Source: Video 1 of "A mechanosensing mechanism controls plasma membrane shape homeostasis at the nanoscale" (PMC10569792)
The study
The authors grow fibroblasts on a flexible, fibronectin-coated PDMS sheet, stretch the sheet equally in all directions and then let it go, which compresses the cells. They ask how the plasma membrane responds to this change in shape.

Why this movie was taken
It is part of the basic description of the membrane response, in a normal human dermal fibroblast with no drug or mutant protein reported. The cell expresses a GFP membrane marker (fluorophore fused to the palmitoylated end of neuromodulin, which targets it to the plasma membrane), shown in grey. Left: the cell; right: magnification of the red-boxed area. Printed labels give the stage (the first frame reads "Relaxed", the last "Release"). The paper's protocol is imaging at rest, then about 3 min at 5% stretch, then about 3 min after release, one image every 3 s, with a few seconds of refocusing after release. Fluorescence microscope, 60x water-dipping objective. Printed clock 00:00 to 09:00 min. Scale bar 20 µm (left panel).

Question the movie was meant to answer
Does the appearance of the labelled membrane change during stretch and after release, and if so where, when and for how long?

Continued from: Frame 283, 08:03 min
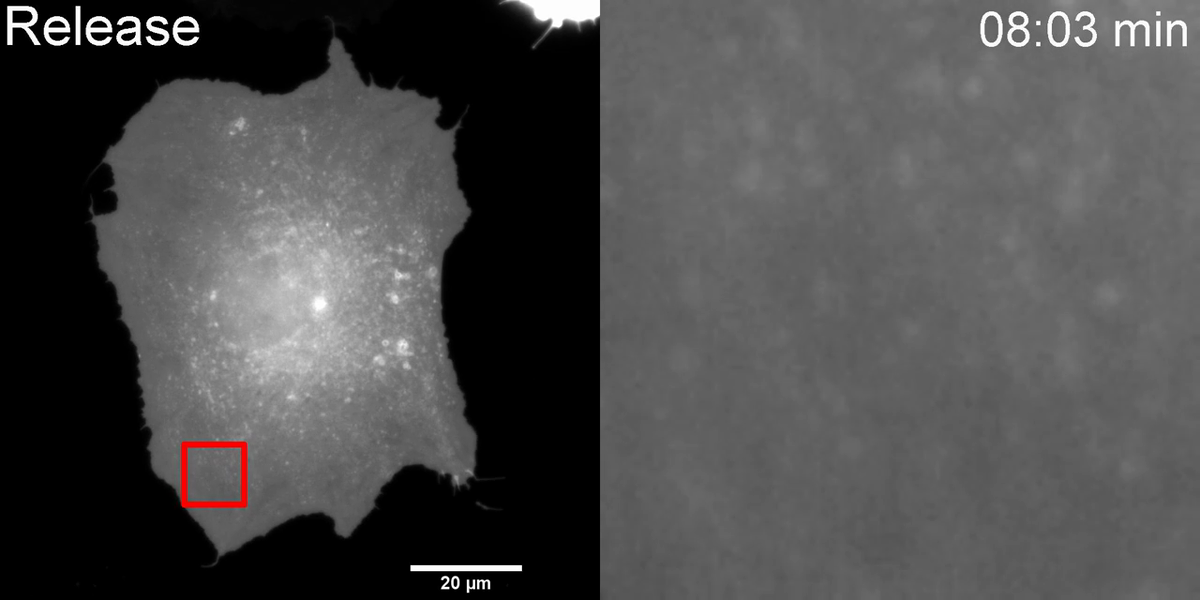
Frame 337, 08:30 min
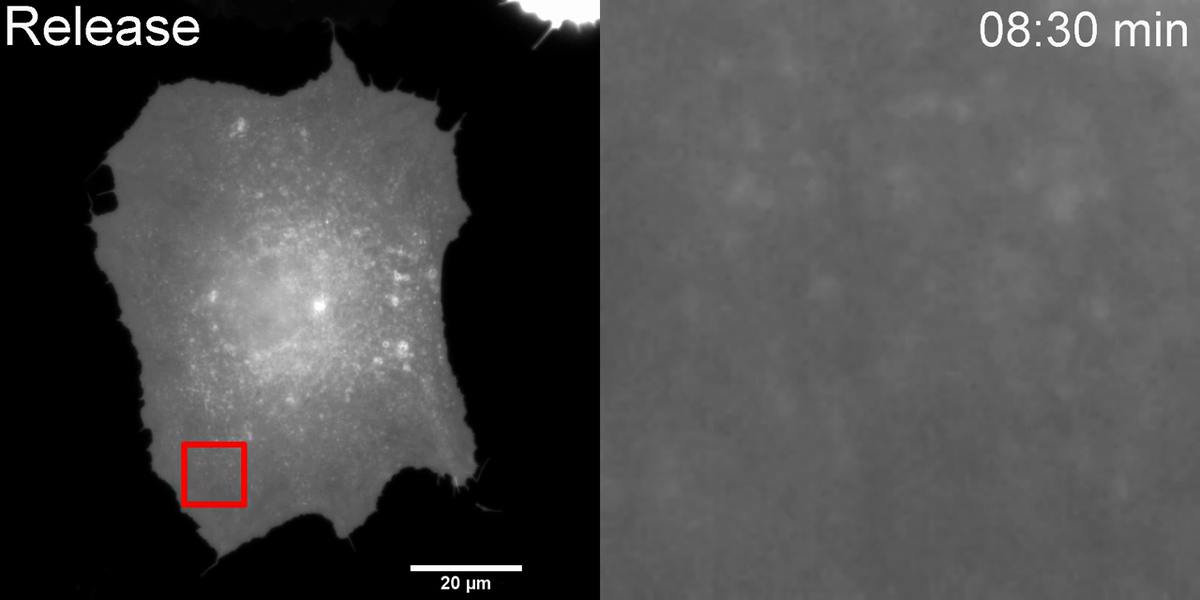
The fibroblast's boxed membrane stays in its resting-like state about two and a half minutes after release, with no second round of folding. The palmitoylated GFP still forms only faint mottling. One weak spot, distinct at 08:03, dims roughly in place and is barely detectable by 08:30. It is therefore unlikely to be a fast-moving vesicle crossing the focal plane, and more likely a tethered vesicle or a small surface irregularity. A nearby irregular patch persists with fluctuating contrast and never condenses into a compact structure like those seen after release.

The cell's corners and concave edge hold, so its adhesions and cortical tension are probably near balance again. At the upper-left notch, the upper process swings outward until about 08:21 and back by 08:27, its tip blurred, probably because it moves or lifts off the sheet, while the process from the notch floor grows toward the lower one without joining it. At the lower-right corner, the process swings through the horizontal to point back along the cell, and shortens. Such free sweeping fits filopodia that have not adhered better than anchored retraction fibres. Any membrane exchanged at these sites is too little to disturb the flat surface.

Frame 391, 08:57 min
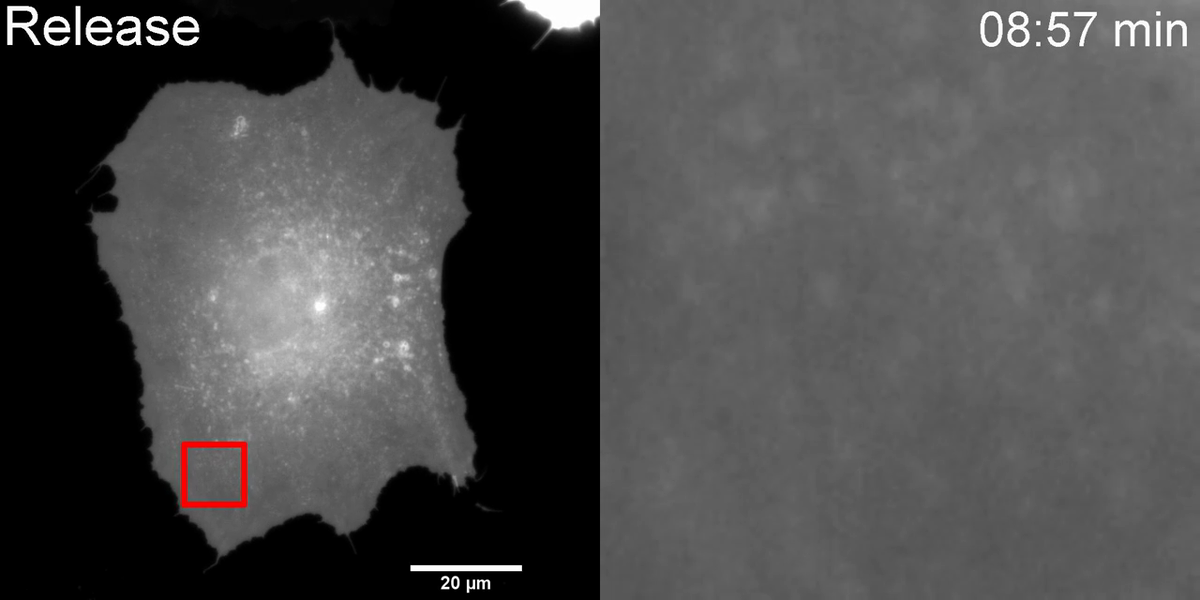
The fibroblast approaches the end of the recording with its boxed membrane still in the resting-like state, almost three minutes after release. The palmitoylated GFP shows only faint mottling, and one weak spot stays in place throughout, as a tethered vesicle or fixed surface irregularity would. The visible folding was therefore a single response to compression: it was absent during stretch, present after release and gone from this region within about 70 s. The surplus membrane has been flattened, redistributed or internalised, but this marker cannot tell how much took each route.

The edge remains active. At the upper-left notch, the upper process comes back into sharp focus from about 08:42 and points outward with a bright tip, its end still free, as it has been whenever it could be followed. The process from the notch floor nearly meets the lower one around 08:36–08:42, but the lower one then shortens and the gap between them widens. The processes thus probe and withdraw without sealing the notch. The main corners and concave edge hold, so the cell's overall adhesion and tension remain near balance.

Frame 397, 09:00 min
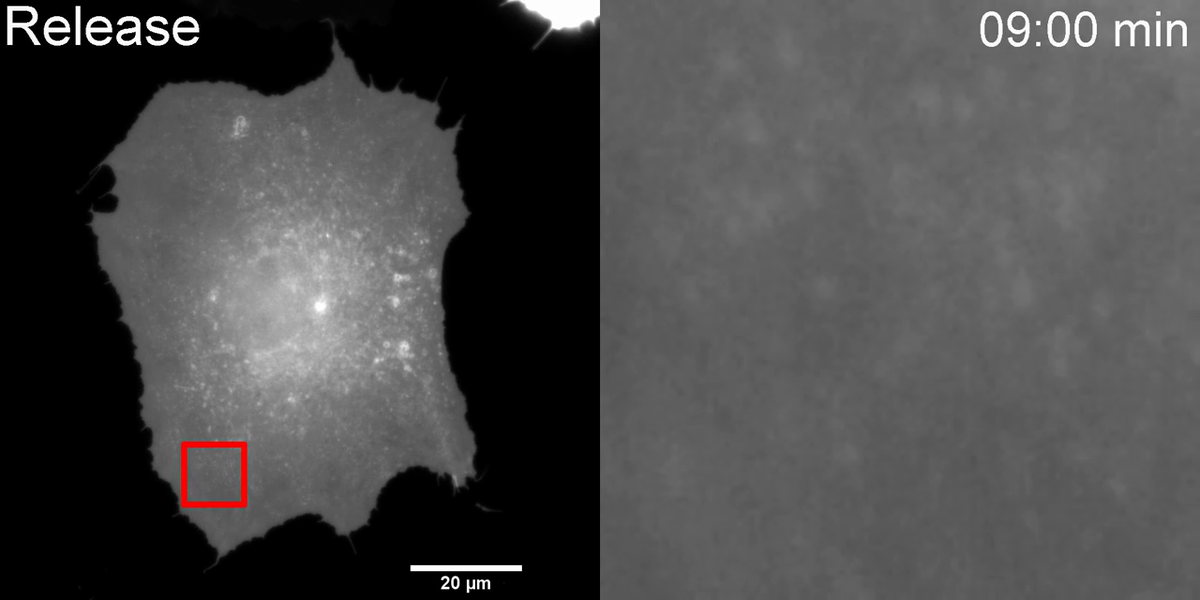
The fibroblast does not visibly change over these last three seconds. In the boxed membrane the palmitoylated GFP keeps its faint mottling, and the weak central spot stays in place. The small differences in other patches are no larger than the usual frame-to-frame flicker, so they are not evidence of new folding or vesicle traffic. The corners, the concave edge and the thin processes at the upper-left notch also hold, as do the ring-shaped, probably endosomal vesicles.

The cell therefore ends with a smooth periphery at this resolution, despite having been compressed about three minutes earlier. Its projected area is still about 3% below rest, so re-extension of the edge has taken up part of the surplus but not all of it. Adhesion and cortical tension are probably again near balance. Folds too small to resolve could remain, and the marker cannot show whether the rest was flattened, redistributed or internalised. Testing for that would need an endocytosis marker, and testing for active resorption would need actin perturbation.

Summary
The fibroblast grips the sheet through its adhesions, so sheet strain becomes membrane strain. At rest (00:00–02:00) the palmitoylated GFP is nearly even across the thin periphery, and the outline is stable. From 03:00 the stretched cell is about 5% wider, but its projected area grows only about 3.5% because the free margin scallops between anchored corners. The boxed membrane stays smooth through 05:00. The cell probably opens small membrane reserves, which are not resolved here.

By 06:00, release has compressed the cell to about 6% below its resting area, and well over a hundred compact bright structures dot the cell body and boxed region. Surplus membrane probably buckles locally where its attachment to the cortex yields. The structures fade in place with a half-life near half a minute and are gone from the box by about 07:09, without visible splitting or travel. Over the same 70 s the margin re-extends and the cell regains 4–5% of its area, which it largely keeps. This favours flattening, probably helped by actin, over endocytosis, but does not exclude internalisation. The periphery then stays smooth to 09:00, while filopodium-like processes probe the edge and ring-shaped, probably endosomal vesicles persist.

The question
Yes, the labelled membrane changes. Stretch produces no bright structures in the boxed periphery (03:00, 05:00), although the cell widens and its margin scallops. Release produces many compact spots, roughly 0.5–0.8 µm across in the box, already present at 06:00, across much of the cell body but sparse in the outermost 5 µm or so. In the box they lose half their contrast in about 15–30 s, keep a fifth to a third of it at 06:42 and vanish by about 07:09, so they last roughly 70 s; some puncta elsewhere clear more slowly, by about 07:36. No new wave follows up to 09:00.

The movie answers where, when and how long clearly for this one cell. Refocusing hides the exact onset, and bleaching makes late, faint spots harder to detect, but it removes only about 4% of the signal while the spots fade. The movie does not establish structure or mechanism. In mouse fibroblasts, similar release-induced reservoirs clear within about 2 min, and their resorption needs ATP and is slowed by depolymerising actin (PMC4490354).

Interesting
1. The release-induced spots are about a third as dense in the outermost 5 µm as further in. Membrane there may be held more tightly to actin and adhesions, which reservoirs avoid in mouse fibroblasts (PMC4490354), or protrusion may absorb its surplus. I am fairly sure of the pattern, unsure of the cause. Test: map spot density against labelled actin, ezrin and adhesions, and repeat with weakened membrane–cortex attachment.

2. The edge re-extends at the same pace as the folds fade. After release the cell is smaller than at rest, and it regains about 200 µm² in 70 s, then stops as the last boxed spots go. Protrusion may pull the folds flat, or both may simply follow recovering actin. I am confident of the timing, not of the link. In another movie of this study, an IRSp53-/-R mouse fibroblast treated with the Arp2/3 inhibitor CK-666, release-induced spots are still present at 09:00. This agrees with a need for branched actin and shows that bleaching alone does not erase such spots, but it is one cell of another type. Test: compare edge advance and spot decay across many cells, with protrusion blocked locally.

3. The visible spots hold little membrane. The bright ones in the box account for only about 2% of its marker signal, whereas release removes about 10% of the cell's projected area; in mouse fibroblasts, reservoirs were estimated to hold about 15% of the projected cell–substrate area after 6% stretch (PMC4490354). Much of the surplus may sit in folds too small to resolve. Confidence is low, because saturation, blur and display scaling affect the estimate. Test: calibrated confocal or super-resolution imaging, or correlative electron microscopy, just after release.

